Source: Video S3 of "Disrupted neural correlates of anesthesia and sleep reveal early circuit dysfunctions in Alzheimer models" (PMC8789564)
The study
The authors record hippocampal CA1 neurons in 4- to 5-month-old wild-type and APP/PS1 mice (a familial Alzheimer's model) during wakefulness, sleep and anesthesia.

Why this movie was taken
It is one of a pair, one per genotype, filmed under deep isoflurane (1.5%) in head-fixed mice once the anesthetic state was stable. By file order this is the wild-type mouse, but no label in the frames confirms the genotype. CA1 excitatory neurons express the calcium sensor GCaMP6f (brighter when calcium rises), imaged at 10 Hz with a miniature one-photon microendoscope. Upper left: raw fluorescence. Upper right: the same field after CNMF-E processing, showing denoised, scaled cell signals in false colour. Bottom: raster of detected calcium events, one row per cell (axis 0-500), time in minutes; the white arrow and red bar mark the presented frame. The raster position runs from about 0 to 1.5 min. No scale bar.

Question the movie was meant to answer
What does the activity of the CA1 population look like under deep isoflurane, in how many cells and with what timing?

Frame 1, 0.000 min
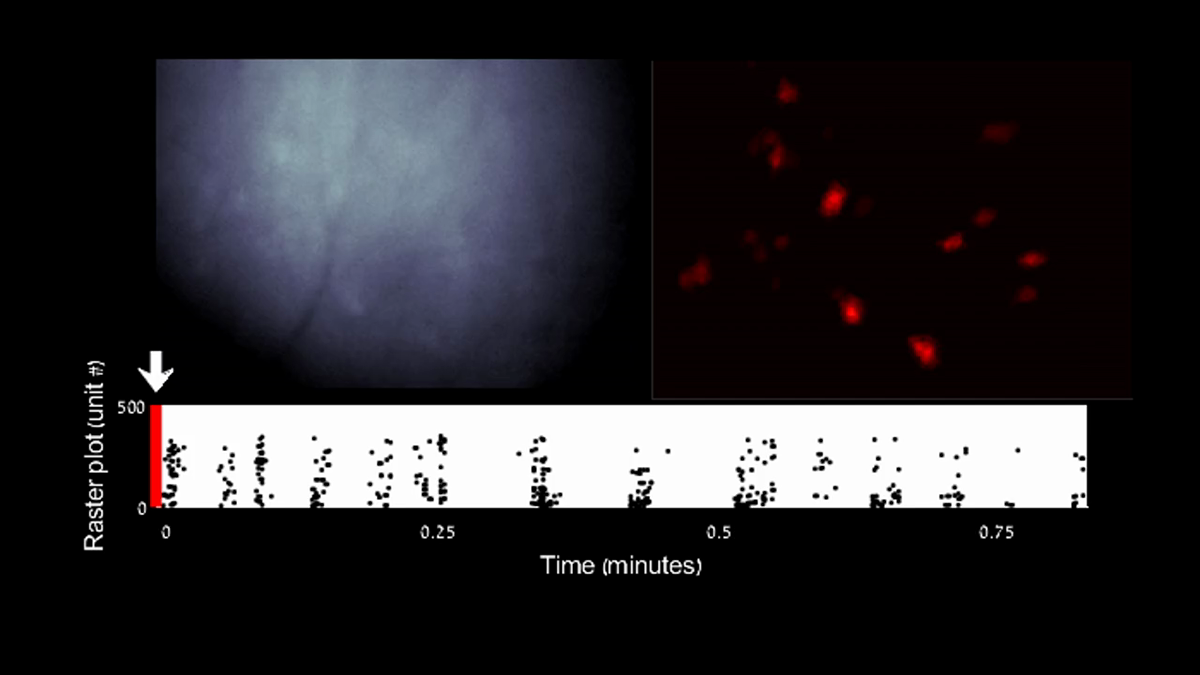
CA1 pyramidal neurons, the main output cells of the hippocampus, are being read out through GCaMP6f, which brightens as spikes let calcium into the cell body. In an awake animal, input from CA3 and entorhinal cortex drives sparse firing in changing subsets of these cells, while local interneurons hold the rest back. Isoflurane is known to strengthen GABA-A inhibition, open potassium leak channels and weaken transmitter release (PMC8504408), so the movie asks what firing survives at depth, and whether it is scattered or shared.

At the start a small minority of the population is active: roughly 20 scattered cell bodies carry calcium signal at very different strengths, against several hundred rows in the raster. They barely stand out in the raw view, where a vessel crosses a diffuse glow, probably out-of-focus cells and neuropil. The marker sits at the edge of the first event cluster, so these cells are probably joining it, though some may still be clearing calcium from earlier spikes.

The raster already shows events grouped into brief volleys every few seconds, separated by near silence. Each volley recruits only some cells, suggesting a shared drive that alternates with suppression, perhaps like anesthetic burst suppression; without an EEG that remains a guess.

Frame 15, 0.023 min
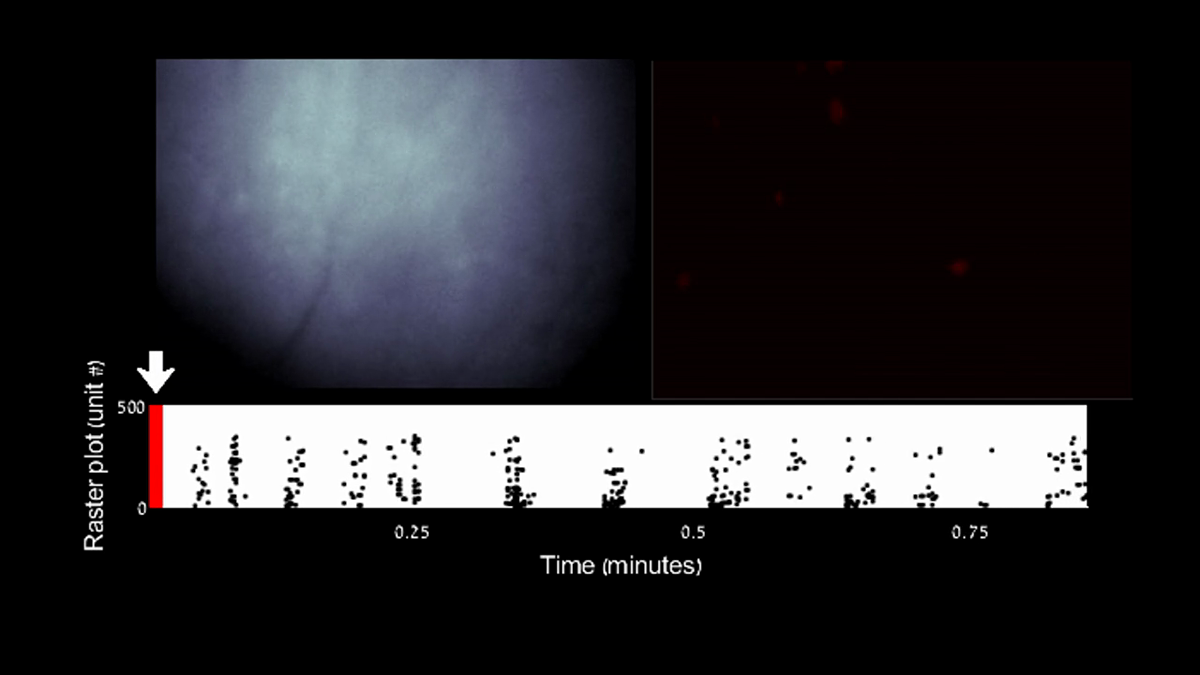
CA1 has run through its first volley and is falling quiet. The volley was staggered, not one synchronous discharge. Within about 0.2 s the starting cells dimmed together, and for the next 0.4 s only three or four cells carried signal, one of them strongly. About ten mostly different cells then lit up, and 0.2 s later a similar number was active, most of them carried over and a few, including the brightest, newly lit. Only about five faint cells remain, and the first raster cluster has passed the marker, leaving a gap of one to two seconds before the next.

A staggered recruitment lasting over a second is much longer than a single sharp-wave ripple, known to last about 0.1 s. It probably reflects a slow window of network excitability in which cells reach threshold at different moments, with inhibition and potassium currents limiting each one. The brightest cells also show in the raw view, supporting real calcium rises. The whole raw field also jumped by about 30% within a fraction of a second and is now fading slowly; a step that large, this close to the first frame, is probably recording start-up and should not be read as neuropil activity. Because the signals are scaled, their fading does not give calcium clearance rates.

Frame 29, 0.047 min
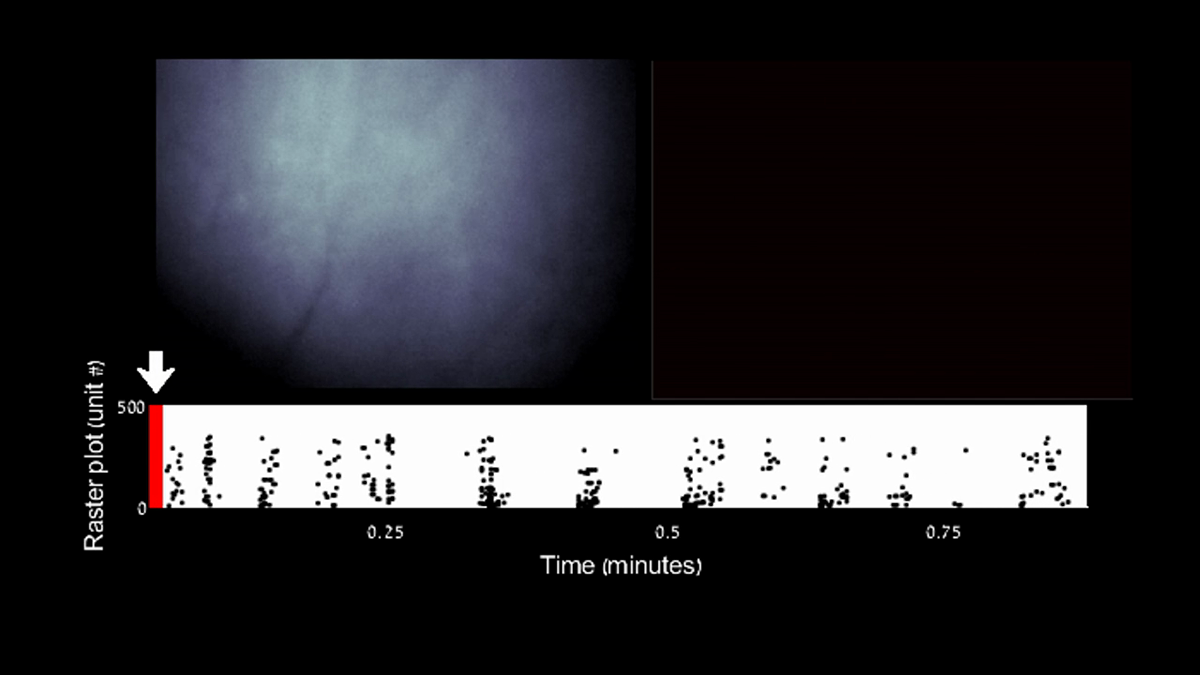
CA1 has dropped from its first volley into near-complete silence. One last pyramidal cell, only faintly active before, brightens as its neighbours fade. About 0.3 s later no cell stands out in the processed view, and none returns for roughly the next 0.9 s. This straggler fits the staggered recruitment seen within the volley.

The pause covers the whole sampled population, so the cells probably share a loss of excitatory drive, with isoflurane-strengthened GABA-A inhibition and open potassium channels holding them below threshold. Spike-driven potassium currents could lengthen the pause in cells that just fired, but most cells did not fire, so they cannot explain silence everywhere. Subthreshold input or isolated spikes could still go undetected.

The diffuse raw glow largely persists, so most of it is probably baseline and out-of-focus fluorescence rather than volley firing. The next raster cluster is almost at the marker, so this quiet state is about to end.

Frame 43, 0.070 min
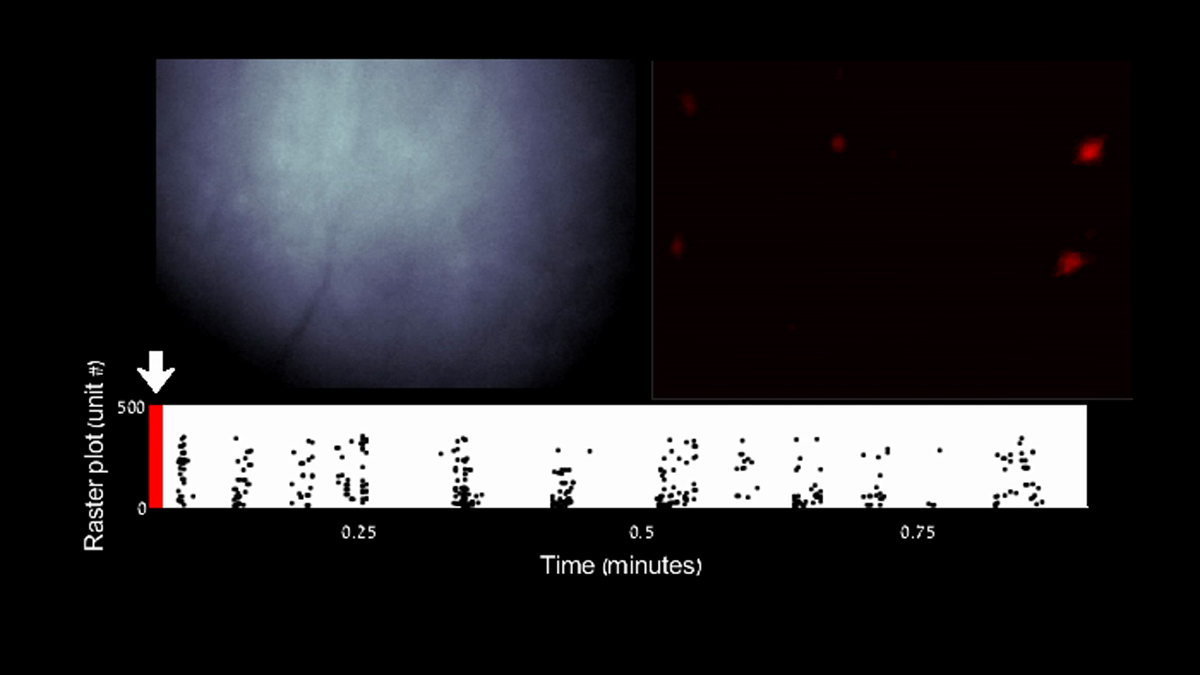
CA1 has left its silence and entered a second, smaller volley. The quiet lasts about another 0.5 s, bringing the pause to at least 1.4 s. One pyramidal cell then fires and fades within about 0.2 s, just as a second, separate cell lights up. Another 0.2 s later some eight scattered cells carry signal. In the next few tenths of a second most of them fade, including two of the brightest, while two other cells on the far side of the field light up strongly. The second cell, almost dark in between, brightens again, so it probably fired twice; the first does not return.

The same staggered pattern in a second volley suggests a shared rise in excitability, probably from returning CA3 or entorhinal drive, that brings only a few cells to threshold at a time. The diffuse raw glow also rises by about 3% across the whole field as the volley starts, which fits broad neuropil or out-of-focus activity behind the few cells that fire visibly. Active neighbours do not light up in sequence across the tissue, which argues against a spreading calcium wave. The lone first cell need not be a trigger; it may simply sit closest to threshold.

The second raster cluster has now passed the marker, so the remaining signal is probably the volley's tail, with a third due in about a second.

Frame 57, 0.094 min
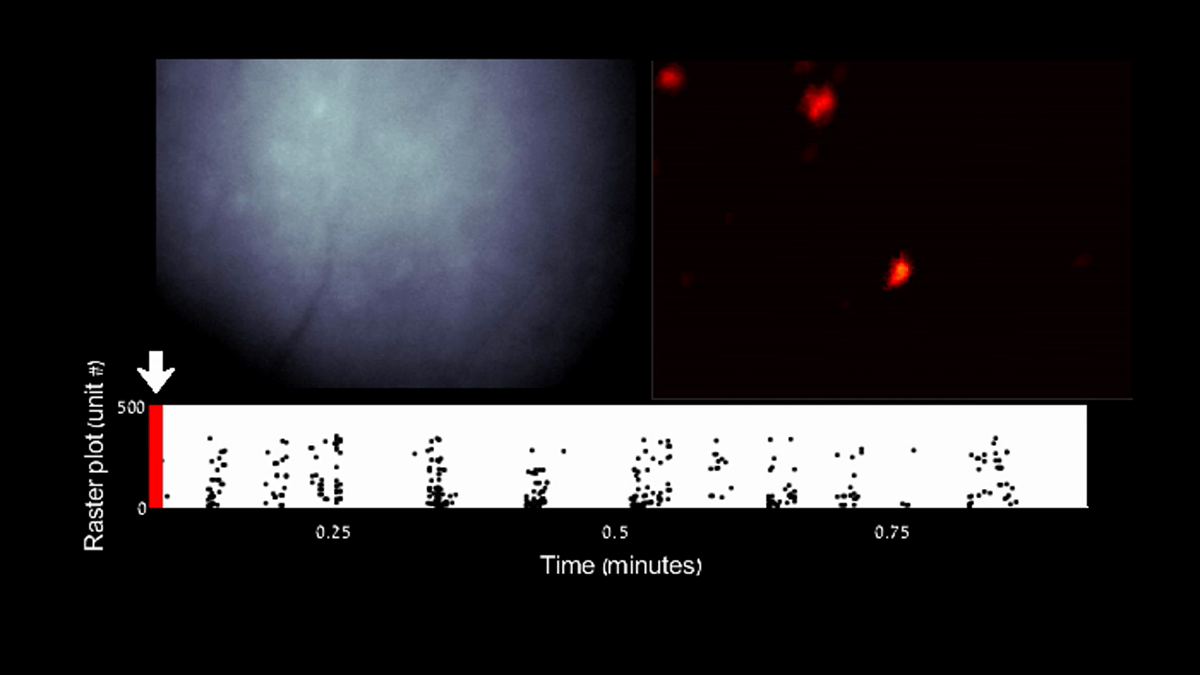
CA1 has gone through another full pause and is now in its third volley. The remaining cells of the second volley dim together within about 0.2 s, then no pyramidal cell stands out for at least 0.4 s and at most about 1 s. This pause is shorter than the previous one, so recovery is probably not set by a fixed clock but by when excitatory drive outweighs inhibition.

The volley opens weakly, with three scattered cells. About 0.2 s later all three are fading, while three others carry strong calcium signals: one near the edge of the field, one beside it in the upper part and one farther down. None was among the cells still lit at the end of the second volley. The strongest upper cell also brightens in the raw view, supporting a real calcium rise.

The third raster cluster lies under the marker, so this is mid-volley. It holds more events than the strong cells seen here, so many members are probably firing weakly or at slightly different moments.

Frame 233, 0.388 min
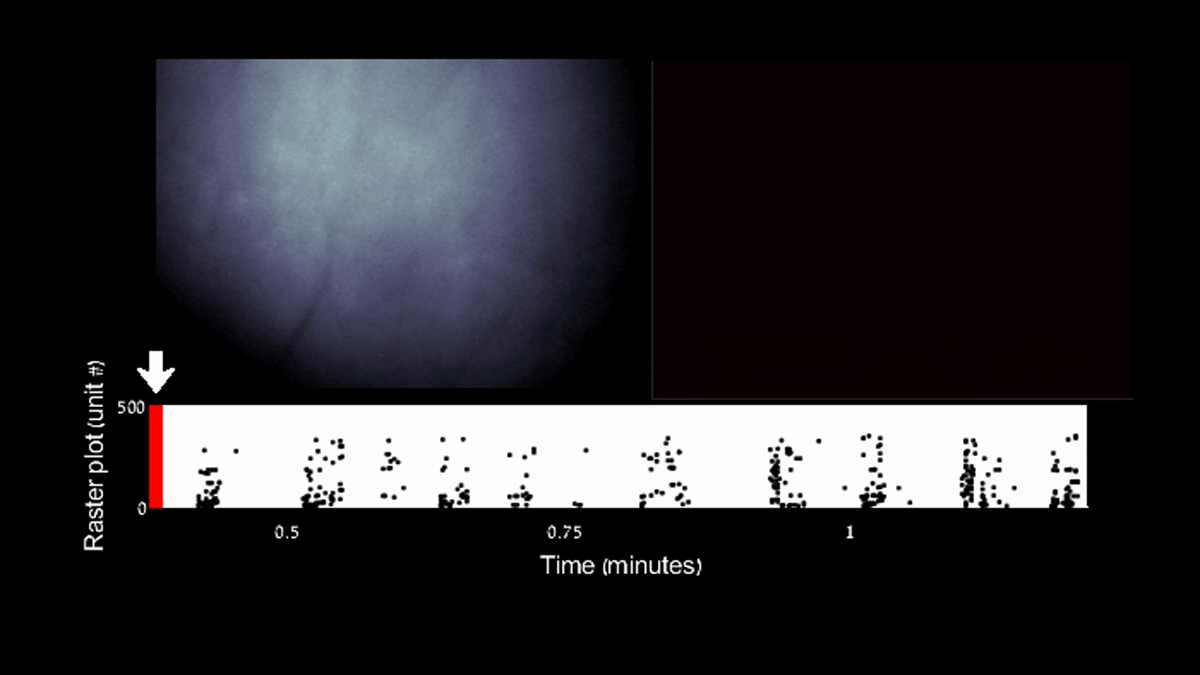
CA1 is still alternating between volleys and silence about 18 s later. The anesthetic state looks stable, with no trend toward continuous firing or full shutdown. The raster places four more volleys in this interval, starting roughly 2 to 6 s apart, which supports recovery without a fixed clock.

Before the latest volley, CA1 passed through its longest pause yet, about 4 s with almost no detected events apart from one faint cell near its end. Some ten scattered cells then carried signal together, and 0.4 s later the volley peaked with nearly 20 lit at once, almost double any volley since the first. None of the opening ten was among the cells lit 0.6 s after they appeared, so the population turned over almost completely. Two very bright cells dominated the tail; the brighter one also stands out in the raw view. Both had nearly faded by 1 s after the peak, and the processed field is now silent again. Nearly 40 different cells took part, and the diffuse glow outside identified cells rose by about 9%, so neuropil or out-of-focus cells probably shared this stronger event.

This volley is denser in the raster than the ones just before the pause. The long rest may have let potassium currents subside and synapses recover, leaving more cells near threshold, but one case cannot separate that from a stronger incoming drive.

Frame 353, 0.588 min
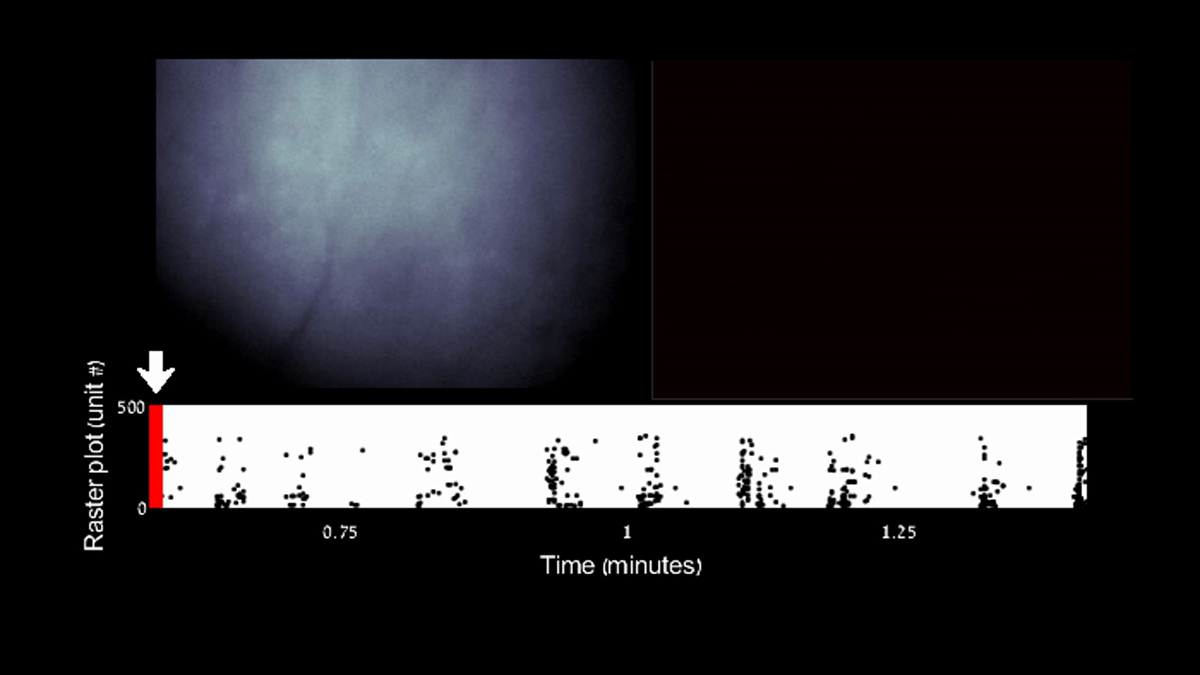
CA1 is still switching between shared silence and brief, partial volleys, so the anesthetic state looks stable over these 12 s. Two volleys fall here, about 5 to 6 s apart. The second followed about 3.5 s of darkness and spread across more of the population than the first, some 33 different cells against 18.

That second volley was again staggered and lasted about 2 s. From a dark field, roughly ten scattered cells lit up, three of them strongly enough to show in the raw view. About 0.7 s later most had faded, though the brightest upper cell still held strong calcium. After another 0.7 s different cells carried weak signal, so adjacent cells reach threshold at separate times. A last set of about eight then lit up some 1.8 s after the start, none of them from the opening group; the shared window was still open after its first members had gone quiet.

Membership is not entirely fresh each time. Eight cells of the first volley here had also fired in the one before it, and nine carried on into the second, including that bright upper cell. Such cells probably sit close to threshold or share strong input, although bright expression would also favour their detection. The field is silent again, with a small cluster just ahead.

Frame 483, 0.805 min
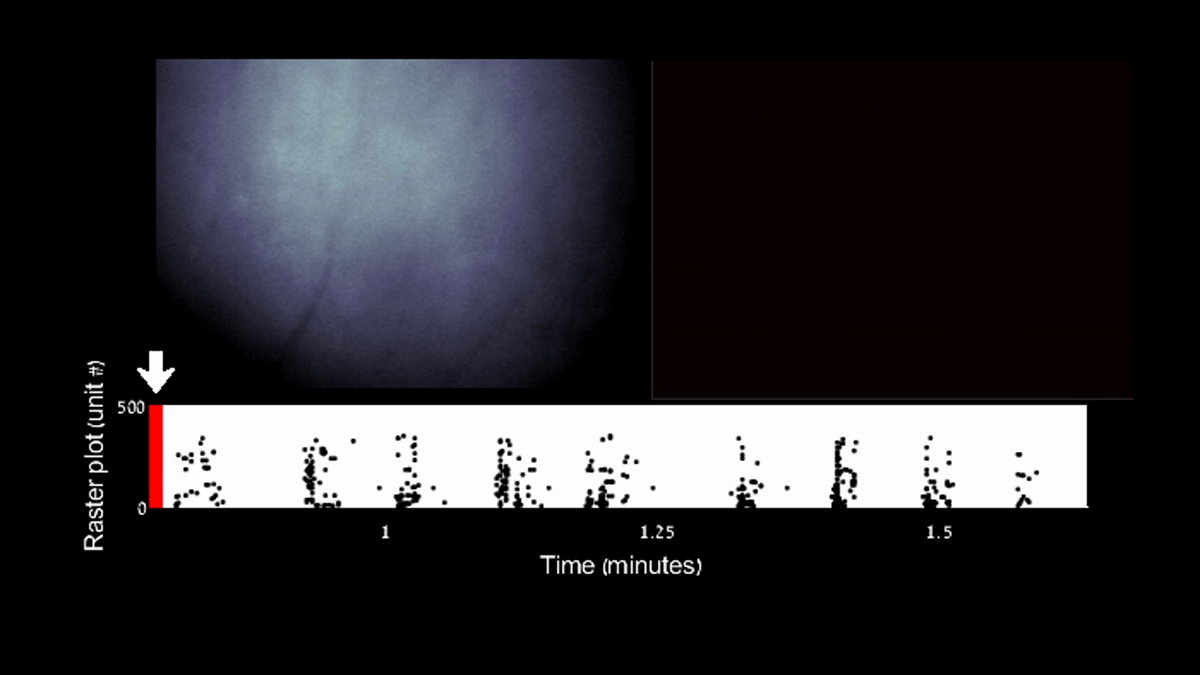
CA1 has passed through three partial volleys, about 3 to 4 s apart and of very unequal size (roughly 8, 24 and 11 different cells), and has now gone over 4 s without another. The alternation therefore persists, but recruitment still fluctuates under stable anesthesia. In the last volley two pyramidal cells carried strong calcium signals; about 0.7 s later one was still lit, while a different cell had replaced the other.

The quiet is not absolute. After nearly 2 s without a visible cell, one cell brightens almost alone, with two others barely detectable, and has faded within 0.8 s. It is the same cell that stayed lit in the last volley, so it probably sits unusually close to threshold. Its firing is not a private event: the diffuse glow across the whole field rises by about 4%, starting slightly before the cell and as strongly as in the small volleys before it. CA1 therefore probably received another broad but weak drive that excited neuropil or out-of-focus cells while inhibition held nearly all the sampled cell bodies below threshold. This apparent single-cell event looks like the weakest end of the volley range.

The field has since been dark for over a second, and the raster places the next volley about a second away.

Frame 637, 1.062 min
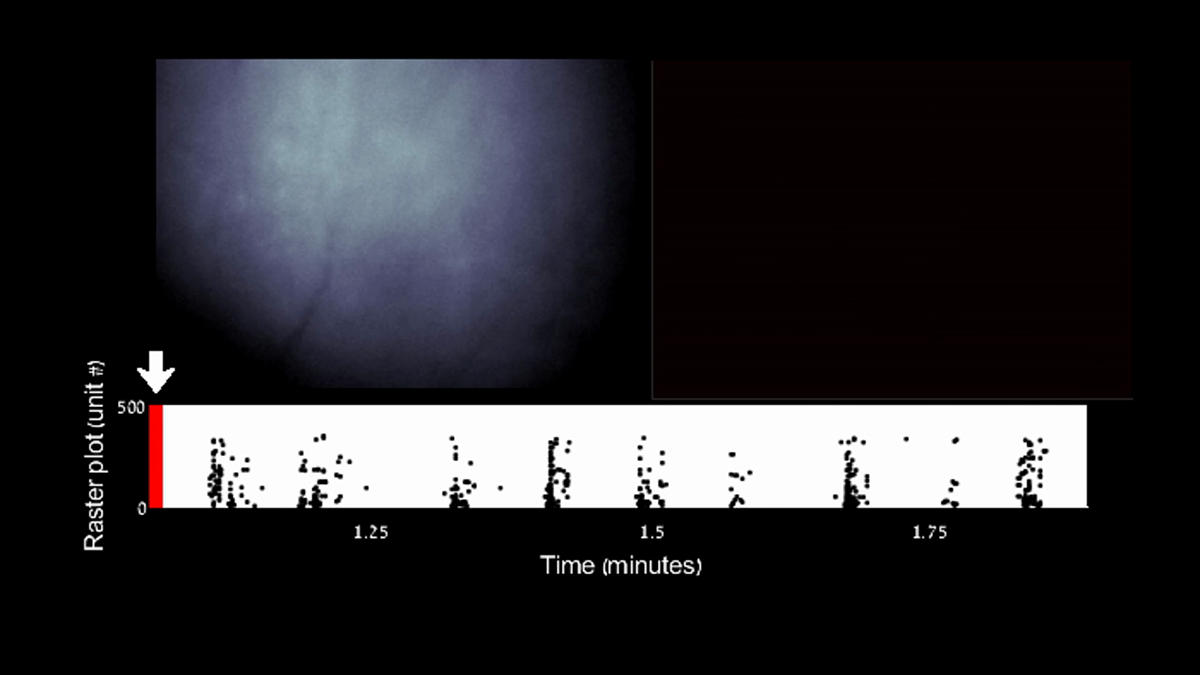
CA1 has passed through three more volleys, starting about 5 to 7 s apart, and is silent again, so the alternation persists. The volley that ended the long quiet was loose and drawn out over nearly 3 s, with no more than about seven cells lit together. The next began more abruptly, with most of its members joining in the first second, and the third lasted only about 1.4 s. The weak event inside that quiet means the first volley was not truly long rested, so it says little about how rest shapes recruitment.

Membership is not reshuffled each time. Two pyramidal cells dominate the tail of the second volley, both visible in the raw view. After a pause of about 2.4 s, broken by only one faint cell, the same two are the strongest among some ten in the third volley. The upper cell peaks first, as the stronger of the two, and the lower one overtakes it 0.2 s later, so the change in their balance is a matter of timing within the volley. They probably have unusually high excitability or strong shared input, but do not fire in lockstep.

About 0.6 s later both have dimmed sharply, while roughly a dozen faint cells carry signal, some persisting and others newly lit. This turnover is partial, not a clean replacement. All have faded soon after; the next volley is over 2 s away.

